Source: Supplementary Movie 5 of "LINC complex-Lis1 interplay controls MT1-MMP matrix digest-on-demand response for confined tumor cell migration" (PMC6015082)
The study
The authors film human cancer cells invading 3D fibrillar collagen gels of different pore size, and test how confinement, the nucleus and its connections to the cytoskeleton relate to MT1-MMP, a membrane protease that cuts collagen and is stored in endosomes.

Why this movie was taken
It is the LINC complex perturbation condition. MDA-MB-231 breast carcinoma cells express H2B-GFP and GFP-DN-KASH (both green: nucleus and nuclear envelope; the label in the frames names only H2B-GFP) and MT1-MMP-mCherry (red: MT1-MMP-containing endosomes). DN-KASH is a dominant negative nesprin-2 KASH domain used to antagonise SUN-nesprin binding. Cells are embedded in small pore size collagen I polymerised at 37 °C (blue; labelled Col-I), with HGF in the medium. Single-panel confocal spinning-disk time-lapse, one image every 5 min; printed clock in h:min, from 00:00 to 08:00 in the usable frames. Scale bar 10 µm.

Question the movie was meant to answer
Where are the MT1-MMP endosomes relative to the nucleus and its direction of movement when SUN-nesprin binding is perturbed?

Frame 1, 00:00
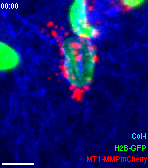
These MDA-MB-231 cells face a mechanical problem: the nucleus is their largest, stiffest part, and the pores of this fibrillar collagen are small. Cytoplasm can squeeze through such gaps, but the nucleus must either deform or have fibres cut ahead of it. MT1-MMP does the cutting once endosomes, carried along microtubules by motors, deliver it to the cell surface. The LINC complex couples nucleus to cytoskeleton: SUN proteins in the inner nuclear membrane bind nesprins in the outer one, which engage actin and microtubule motors. DN-KASH should occupy SUN and displace endogenous nesprins, testing whether this linkage positions the endosomes relative to the advancing nucleus.

The central cell begins with an elongated nucleus, about 15 by 10 µm, consistent with confinement or polarity. Its MT1-MMP endosomes are not confined to one side: a dense cluster caps one nuclear pole, others line a flank or lie over or under the nucleus, and a looser group extends past the opposite end, probably into a protrusion. A neighbour's brighter nucleus abuts that end, so some endosomes there may be the neighbour's. H2B and DN-KASH share the GFP signal, so brightness cannot report DN-KASH dose. One frame gives no direction of movement, so the capped pole cannot yet be called front or rear.

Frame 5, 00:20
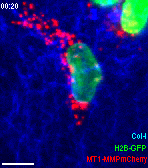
The central cell's nucleus is advancing toward its capped pole: that pole moved about 5 µm along the collagen, while the opposite pole followed only 1 to 2 µm. The nucleus therefore lengthened to about 18 to 19 µm and now bulges on one flank, as expected if it is pulled or squeezed through a tight space. SUN-nesprin perturbation has evidently not stopped it moving, perhaps because residual linkage or actomyosin pressure suffices.

For now the MT1-MMP cap is at the nuclear front, with a few endosomes several micrometres ahead. Yet endosomes also spread behind, into a fan whose tip advanced about 9 µm the opposite way. This is probably a growing protrusion carrying endosomes outward along microtubules, so cell and nuclear polarity may disagree. As the neighbour's nucleus withdrew, the fan stayed continuous with this cell, settling most of the earlier ambiguity. Whether the cap is clearing fibres is unknown, as no gap in the collagen is resolved.

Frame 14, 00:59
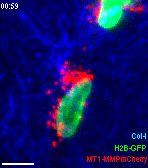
The cell has resolved its conflicting polarity: the protrusion holding the endosome fan collapsed, making that end the rear. Its tip started pulling back while the nucleus was nearly stationary, and by 00:59 had withdrawn about 20 µm. The nucleus then swung and slid roughly 11 µm away from it, mostly in the last 15 to 20 minutes, narrowing to about 7 to 8 µm. This order suggests that actomyosin contraction at the rear pushed it forward, though pulling from the front is not excluded. Collagen strands now converge where the fan lay, probably bundled by traction.

MT1-MMP endosomes now sit mainly against the trailing nuclear pole. The front cap has dispersed, leaving a string along one flank and a few at the leading pole, so the earlier frontal cap was transient. This fits a need for SUN-nesprin linkage to hold endosomes ahead of the nucleus, but retraction could also have swept them into the rear, and this view has no control cell.

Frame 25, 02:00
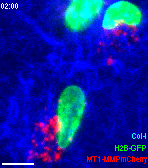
The cell is reorganising around a nearly stalled nucleus: its MT1-MMP endosomes pass the nucleus instead of staying behind it. The dense cluster leaves the trailing pole, slides steadily about 15 µm along one flank and ends beside the leading third, while scattered endosomes now lie beside and slightly ahead of the leading tip. Meanwhile the nuclear centre shifts only 2 to 3 µm. The compact cluster probably marks the centrosome, where dynein gathers endosomes, with microtubules carrying others into a forming front; neither is labelled.

The nucleus becomes pear-shaped, its leading end narrow and its rear about 8.5 µm wide, as expected if the tip enters a gap that the bulk cannot pass. A neighbour's nucleus is indented where its own endosomes gather, consistent with a centrosome pressing there.

This weakens my reading that rear endosomes reflected lost SUN-nesprin anchoring; retraction sweeping them backward now seems likelier. Forward positioning remains possible under DN-KASH, though residual linkage could contribute.

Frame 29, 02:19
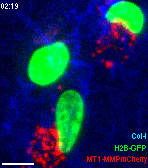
A neighbouring nucleus now makes the fastest move in view, about 20 µm toward the central cell at just over 1 µm/min, slowing as it nears that cell. It stays broad, about 11 µm across, so it has probably found a wide gap or loosened collagen. The slowdown may mean crowding or fibres ahead. Its trailing edge flattens, as if something pushes or restrains it there. Faint, blurred MT1-MMP endosomes follow behind; isolated spots appear ahead, but their owner is uncertain. This cell therefore moves its nucleus quickly without a visible frontal cluster, consistent with lost SUN-nesprin positioning, though endosomes out of focus could be missed.

The central nucleus creeps only about 1.5 µm, keeping its pear shape, while its endosomes gather into a rounded field beside and just beyond the leading tip. Forward placement thus persists there without rapid passage, suggesting that endosome position alone does not set nuclear speed. The collagen dims abruptly everywhere, so this is a display change, not digestion.

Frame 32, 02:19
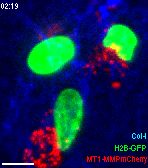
The neighbour with the indented nucleus is now migrating with its MT1-MMP endosomes in front. Its nucleus travels about 8 µm toward them, fastest midway, while the endosome field and its large distal spot advance slightly less, so the spot's lead over the hollow narrows from about 13 to 11 µm. The leading face remains concave, though more angular. Pulling at a single point should draw out a tip, so the nucleus is more likely pushed from behind by actomyosin against a centrosomal region, which is unlabelled. Endosomes can thus lead a moving nucleus under DN-KASH, although residual linkage may help.

The broad nucleus reverses by about 3 µm, elongating as it turns back toward its faint endosomes. Its earlier advance without a frontal cluster was not sustained, so it is weaker evidence for lost positioning. The central nucleus stays stalled while its endosomes reshuffle.

The clock is stuck; at 5 min per image, roughly 15 min have passed.

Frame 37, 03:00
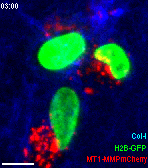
The indented neighbour is turning as it migrates, and its MT1-MMP endosomes shift before the nucleus does. Over about 10 min the large distal spot swings about 3 µm sideways while the nucleus barely moves. The nucleus then advances about 6 µm in two bursts separated by a pause, which suggests intermittent contraction or fibres yielding. The spot stays roughly 11 µm ahead.

During the first burst the nucleus folds into a kidney shape, thinning to about 6 µm, as its endosomes condense into a band along the hollow. This strengthens the idea of the nucleus being pressed from behind around a centrosomal region, although motor pulling spread across the envelope could look similar. Close nucleus-endosome apposition thus survives under DN-KASH, whose dose per cell is unknown.

The broad nucleus slides about 3 µm toward this neighbour, then stops about 3 µm away. Its endosomes lie along one flank, neither front nor rear. The central nucleus remains stalled, with endosomes clustered beside its narrow tip, so their placement still does not predict passage.

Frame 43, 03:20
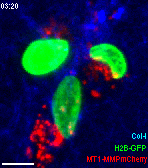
The central cell's stalled nucleus is now backing away from its MT1-MMP cluster. It creeps about 3.5 µm toward its broad end at a steady pace, tapering into more of a spindle. The densest endosomes follow, staying against the narrow pole, so they now trail the movement, while a few appear over or under the nucleus. The earlier forward endosome position therefore did not commit the nucleus to that direction. This fits weakened SUN-nesprin coupling, but an impassable gap could also force retreat.

The indented neighbour advances about 2.5 µm toward its endosomes, then loses that gain within one image. Its distal spot recoils about 4 µm in the same image while the other two nuclei do not share the movement, so the cell probably lost front adhesion under tension. Collagen is re-imaged only about every 20 min here, so recoil of the local fibres themselves cannot be excluded. The nucleus bends into a crescent about 5 µm thick with endosomes still packed in its hollow. Nucleus and endosomes recoil together, suggesting they remain mechanically associated, though simple packing could do this.

The broad nucleus reverses about 5 µm away from this neighbour, leaving its endosomes along its flank.

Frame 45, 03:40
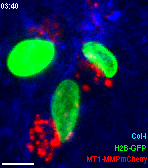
The broad nucleus is moving ahead of its own MT1-MMP endosomes. It continues about 4.5 µm away from the indented neighbour, keeping its broad shape, so its path is probably not tight. Its faint endosomes shift only about 2.5 µm, leaving them along the flank and around the trailing corner. This looser following fits weakened SUN-nesprin coupling, although endosomes out of focus could be missed.

In the indented neighbour, the distal spot first moves about 3 µm sideways and toward the nucleus; the nucleus then shifts about 2.5 µm sideways and its hollow becomes shallower, suggesting that pressure around the endosomes eases. The new collagen image, about 20 min after the last, shows the bundles behind it displaced by about 1 to 1.5 µm in nearly the same direction and the wider gel by about half that. Local traction is therefore likely on top of some drift, but when within those 20 min the fibres moved is unknown.

The central nucleus has stopped retreating and regains about 1 µm toward its narrow tip, where its endosomes draw into a compact field. That retreat was therefore not sustained, weakening it as evidence for lost coupling.

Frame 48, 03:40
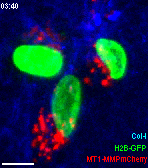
The indented neighbour now moves its nucleus away from its MT1-MMP endosomes, reversing their earlier order. The nucleus goes about 3.5 µm with its convex face leading, fastest midway; then that face stops while the lagging end catches up and the hollow opens almost flat. Endosomes along the hollow follow, but the distal spot only wanders, with no net progress along that path, so they now trail. This weakens my picture of a nucleus pushed steadily behind a leading centrosomal region. Weakened SUN-nesprin coupling could explain it, but so could a plain reversal of cell polarity.

The broad nucleus turns about 40°, first edging slightly away from this neighbour, then jumping about 3 µm back toward it in one image. Its faint endosomes gather at the corner nearest the neighbour just before the jump, so here their shift may precede nuclear movement.

The central nucleus backs off about 1.5 µm in one step, with its dense cluster following the narrow tip. The three nuclei move at different moments and in different directions, so these are real movements rather than drift. About 15 min have passed.

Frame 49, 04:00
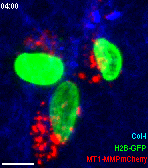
The broad nucleus again moves ahead of its MT1-MMP endosomes, shifting about 2.5 µm away from them toward the central cell. Their brightest spot follows only about 1.5 µm, so the space behind the nucleus widens. Its last jump toward the neighbour was therefore not the start of a sustained turn. This recurrent lag fits loosened SUN-nesprin coupling, though actomyosin pushing from the rear could do the same.

The central nucleus moves about 1.5 µm in nearly the same direction, but toward its own endosomes. Its narrow tip slides alongside the dense cluster, which hardly advances. The two nuclei now almost touch, so the broad one may be pushing it; collagen landmarks shift less and the other way, arguing against drift alone.

In the indented neighbour, the distal endosomes swing 2 to 3 µm sideways while the nucleus follows about 1.5 µm, so they begin to lead again. Its hollow has filled out and more endosomes overlap it, suggesting that local pressure has eased. The three cells thus show no shared endosome-nucleus order.

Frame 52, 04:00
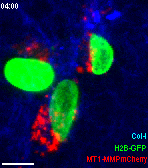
The broad nucleus and its MT1-MMP endosomes now travel together, so their recent lag was not sustained. Over about 15 min both move roughly 3.5 µm, with the endosomes still along the same flank. The nucleus first edges toward the central cell, then slides past it, probably deflected by that cell or by fibres. The central nucleus barely moves, which weakens my idea that the broad one pushes it.

The indented neighbour moves toward its flank endosomes. Its nucleus jumps about 2.5 µm along its long axis, then partly recoils. The other nuclei do not share this, so it is the cell's own movement and suggests elastic tension, in the cell or in fibres it holds. The face against the endosomes becomes straight and the nucleus narrows by over 1 µm. The distal endosomes draw in beside it, probably as cytoplasm contracts, though rotation could also narrow it.

The central cell's endosomes compact and shift 2 to 3 µm back along the flank of a nearly still nucleus. Endosome transport thus continues without nuclear movement.

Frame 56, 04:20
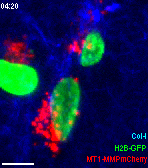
The indented neighbour gives way along one direction within a single image. Its MT1-MMP endosomes first gather at one nuclear end and the nucleus edges just over 1 µm that way, then turns. The nucleus then jumps about 3 µm obliquely back toward the bright collagen aggregates, while the main endosome cluster shifts about 6 µm to a position beside mid-nucleus. The other two nuclei do not share the jump, so the protrusion at that end may have lost adhesion and recoiled, although motor transport could also carry endosomes that far. The nucleus also looks smaller and dimmer, and endosomes in all three cells brighten in this image. A change of focal plane could therefore exaggerate the jump, and one image does not establish a lasting change of direction.

The broad nucleus withdraws about 5 µm from the central one, speeding up late. Its endosomes travel about 4 µm and stay along the flank, again arguing against consistent lag under DN-KASH.

The central nucleus stays stalled while its endosome field draws closer to the flank and narrow tip. Nearby MT1-MMP still does not guarantee nuclear passage.

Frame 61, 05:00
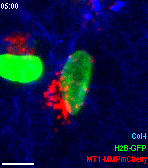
The central cell ends its long stall by running its nucleus backwards, broad pole first, into space its neighbour has just vacated. The indented neighbour's nucleus nears it, then shrinks, dims and vanishes over about 15 min, most likely by leaving the focal plane, which supports the out-of-plane movement suspected earlier. As that nucleus fades, the central one starts moving, at a steady 0.6 µm/min for about 15 min, roughly 9 µm in all. It stays about 20 by 9 µm, so the neighbour had probably left, or was occupying, an already open track, and crowding may have helped block this direction.

Its MT1-MMP endosomes keep pace but stay massed along one flank and the trailing pole, with only isolated spots at the leading pole. A frontal cluster is thus unnecessary here. This fits weakened SUN-nesprin positioning with rear actomyosin pushing, though a track needing little digestion could suffice.

The broad nucleus shifts 1 to 2 µm toward its flank endosomes and narrows, flattening against them.

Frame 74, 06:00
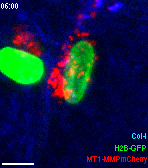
The central nucleus runs on while some MT1-MMP endosomes begin to move ahead of it. It advances nearly 5 µm toward the bright collagen aggregates in about 30 min. Within the first 15 min endosomes string along the flank to the leading pole and a few lie just beyond it, though most stay massed beside the trailing half. The nucleus then shifts back 1 to 2 µm and stalls. Collagen is re-imaged only about every 20 min, but around this time nearby fibres move 1.5 to 2 µm in nearly the same direction and distant ones well under 1 µm. The nucleus thus probably recoiled with a locally strained matrix rather than slipping through it. A small arc of endosomes now lies 2 to 3 µm beyond the leading pole. Scattered spots reach the aggregates, although some could belong to the neighbour that left the plane. The dense mass also moves from the trailing pole toward mid-flank, probably by motor transport. Forward delivery is therefore possible under DN-KASH, but partial. My earlier claim that a frontal cluster was unnecessary holds for the open stretch.

The broad nucleus first edges toward its endosomes with a slightly hollowed face, then rotates about 20 to 25°. The endosomes stay along that flattened face, so the two turn together, through residual linkage or simple packing.

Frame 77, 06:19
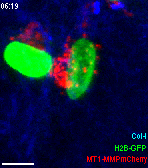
The central cell does not keep its MT1-MMP endosomes at the nuclear front. The arc beyond the leading pole breaks up within one image, leaving one or two spots ahead, while the dense mass advances about 3.5 µm to mid-flank and rounds up there. The nucleus first holds still, then steps only about 1 µm forward and stops. Endosomes thus redistribute largely independently of nuclear advance, probably by motor transport or with a shifting centrosome. Forward delivery in this cell has so far been a trickle of spots that does not build into a lasting cluster, although spots leaving focus could contribute to the loss.

The broad nucleus travels about 3 µm obliquely toward the central cell, slowing until its edge meets that cell's endosome mass; crowding may brake it. Its own endosomes keep pace along the flattened face but become fainter and more spread. Neither cell has a stable frontal cluster, which fits weakened SUN-nesprin positioning, although both nuclei move too little here for a strong test.

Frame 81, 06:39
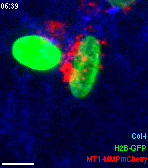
The broad nucleus moves about 3.5 µm obliquely toward the central cell, but its MT1-MMP endosomes travel roughly twice as far. They slide along the flattened face, gather into a compact patch obliquely ahead, and mostly leave the envelope, while that face rounds out. This separation corrects my view that endosomes and nucleus were turning as one unit. It fits weak SUN-nesprin coupling, with motors or a shifting centrosome probably carrying the endosomes. It also shows that they can still move ahead of the nucleus.

The central nucleus creeps only about 1 µm, while its dense endosome mass thins into a band along the flank, reaching almost to the leading pole without forming a frontal cap.

Another cell's dim nucleus enters beside the collagen aggregates, possibly the neighbour that left the plane, so endosomes there may be its own. The new collagen image, about 20 min after the previous one, shows the nearest aggregate displaced nearly 2 µm toward the central cell, more than the surrounding gel. The entering cell probably pushed or pulled it, although a focus change could contribute.

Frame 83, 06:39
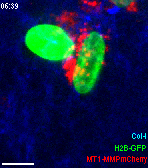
The broad nucleus now makes a brisk, sustained move of about 5 µm toward the central cell in roughly 10 min, and its MT1-MMP endosome patch travels just as far. The patch stays obliquely ahead, so its earlier separation did not grow; endosomes and nucleus can share a direction under DN-KASH without lying against each other, perhaps because actomyosin moves the whole cell body.

The leading nuclear pole narrows as it wedges against the central cell's endosome mass, which parts around it, leaving a band and a rounded clump. Endosomes overlapping the tip are probably over or under it. The central nucleus first advances about 1.5 µm toward the collagen aggregates, then is displaced under 1 µm sideways, away from the contact. This revives the idea that one nucleus can push another, though weakly.

A bright collagen strand already overlapped the edge of the broad nucleus when collagen was last imaged, so the nucleus is probably passing above or below this fibre. Collagen is not re-imaged during this advance, so whether the strand stays intact is not yet known.

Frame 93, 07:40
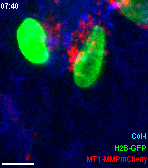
The broad nucleus gives up its advance and backs out of contact with the central cell. It wedges in about 2 µm further, then recoils nearly 4 µm across two images and withdraws more slowly, turning about 45° as it goes. Crowding or contact repulsion could explain this. Its MT1-MMP patch follows but spreads along the face nearest the central cell, so endosomes that were obliquely ahead now trail. Their order reversed with the direction, which fits weak SUN-nesprin positioning or simply incomplete repolarisation. The collagen strand re-emerges intact where the nucleus had overlapped it, confirming that it was bypassed rather than digested.

Mostly after contact loosens, the central nucleus shifts about 2 µm toward the aggregates, its leading end narrowing. Its dense endosome mass moves about twice as far along the flank, and scattered spots lie beside and ahead of that tip, although some may belong to the dim-nucleus cell now entering further. Elsewhere, faint endosomes line a collagen strand with no nucleus nearby, probably inside another cell's protrusion.

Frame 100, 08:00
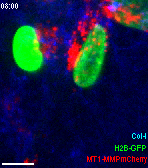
The broad nucleus keeps withdrawing from the central cell, with its MT1-MMP endosomes behind it. It moves about 3 µm and turns slightly; most of the travel is gradual, then it stops. The endosomes follow by about 2 to 3 µm, so no frontal cluster forms. Before most of this movement, the trailing face caves in. The hollow persists at varying depth and shifts along with the nucleus, while a bright collagen spot beside it stays in place between the two collagen images. That points to something inside the cell, perhaps a centrosome gathering these endosomes, rather than a fixed fibre, though a fainter fibre moving with the cell is possible. Such close apposition under DN-KASH could reflect packing or residual linkage.

The central nucleus stays stalled while its endosome mass fills out along the flank. Scattered spots persist beyond the narrow tip without nuclear advance.

The dim nucleus enters about 1.5 µm further, with many endosomes now overlapping its leading edge. The nearest aggregate has not moved with it by the last collagen image, so the two are not firmly coupled here.

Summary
Cells in dense collagen must move a large nucleus through small pores, while motors deliver MT1-MMP endosomes that can supply collagen-cutting protease. Under DN-KASH, nuclei still moved, in bursts, stalls and reversals. In the central cell, endosomes capped the advancing pole at 00:20, but rear retraction left most of them trailing by 00:59. By 02:00 they had passed the nearly still nucleus and gathered beside its narrow tip, yet it stayed stalled until after 04:20. It then ran about 9 µm the other way by 05:00, with endosomes along its flank and rear. A trickle of spots moved ahead from about 05:15 and formed a small arc at 06:00, which broke up by 06:19; at 08:00 the dense mass lined the flank, with scattered spots ahead. The indented neighbour's endosomes led until about 03:00, then trailed around 03:40. The broad nucleus's endosomes were mostly flanking or trailing, and obliquely ahead only around 06:39. Rear actomyosin probably drove much of this movement.

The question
Partly answered. MT1-MMP endosomes stay near the nucleus but keep no fixed position relative to its movement: they lead (00:20; indented neighbour, 02:19), trail (00:59; central cell's run before 05:00; broad nucleus, 08:00) or flank (06:00, 08:00). In the central cell's two fast moves their centre lay mostly behind the nuclear centre, by about 6 µm. In the paper's unperturbed cell in the same dense collagen (Supplementary Movie 1), it led by about 7 to 12 µm throughout nearly 4 h of forward movement. The contrast fits a role for SUN-nesprin linkage in keeping endosomes in front. However, that control cell's endosomes also trailed for over an hour after it reversed, so the 45 min run around 05:00, itself a reversal, is weak evidence alone. The move by 00:59 kept its direction and is the better case, though retraction could have swept endosomes rearward. Few nuclei, one control cell, unknown DN-KASH dose and one focal plane limit this, and long stalls test position poorly.

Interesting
Two nuclei are hollowed where their endosomes gather (02:19, 08:00). A centrosomal region may press on the envelope despite DN-KASH. The hollows are clear; the cause is uncertain. Label centrosomes, microtubules and DN-KASH separately, then depolymerise microtubules.

The central nucleus ended its stall just as a neighbour's nucleus faded from the plane beside it, and the broad nucleus recoiled after contact by 07:40. Cells may share tracks and obstruct each other. I am moderately sure of the timing, not of causation. Image full volumes with a membrane marker and a cleaved-collagen antibody, and compare isolated cells or laser-made tracks.

Collagen close to the cells moves with them: nearby fibres shifted 1.5 to 2 µm along with the central nucleus's backward step around 05:40, and an aggregate shifted nearly 2 µm as another cell entered (06:39), but not by 08:00. The matrix may be strained and released by traction. I am unsure, because collagen is refreshed only about every 20 min here. The bright aggregates overlap MT1-MMP signal and could be compacted fibres or internalised collagen. Image collagen at every time point, inhibit myosin, and add lysosome and membrane markers.

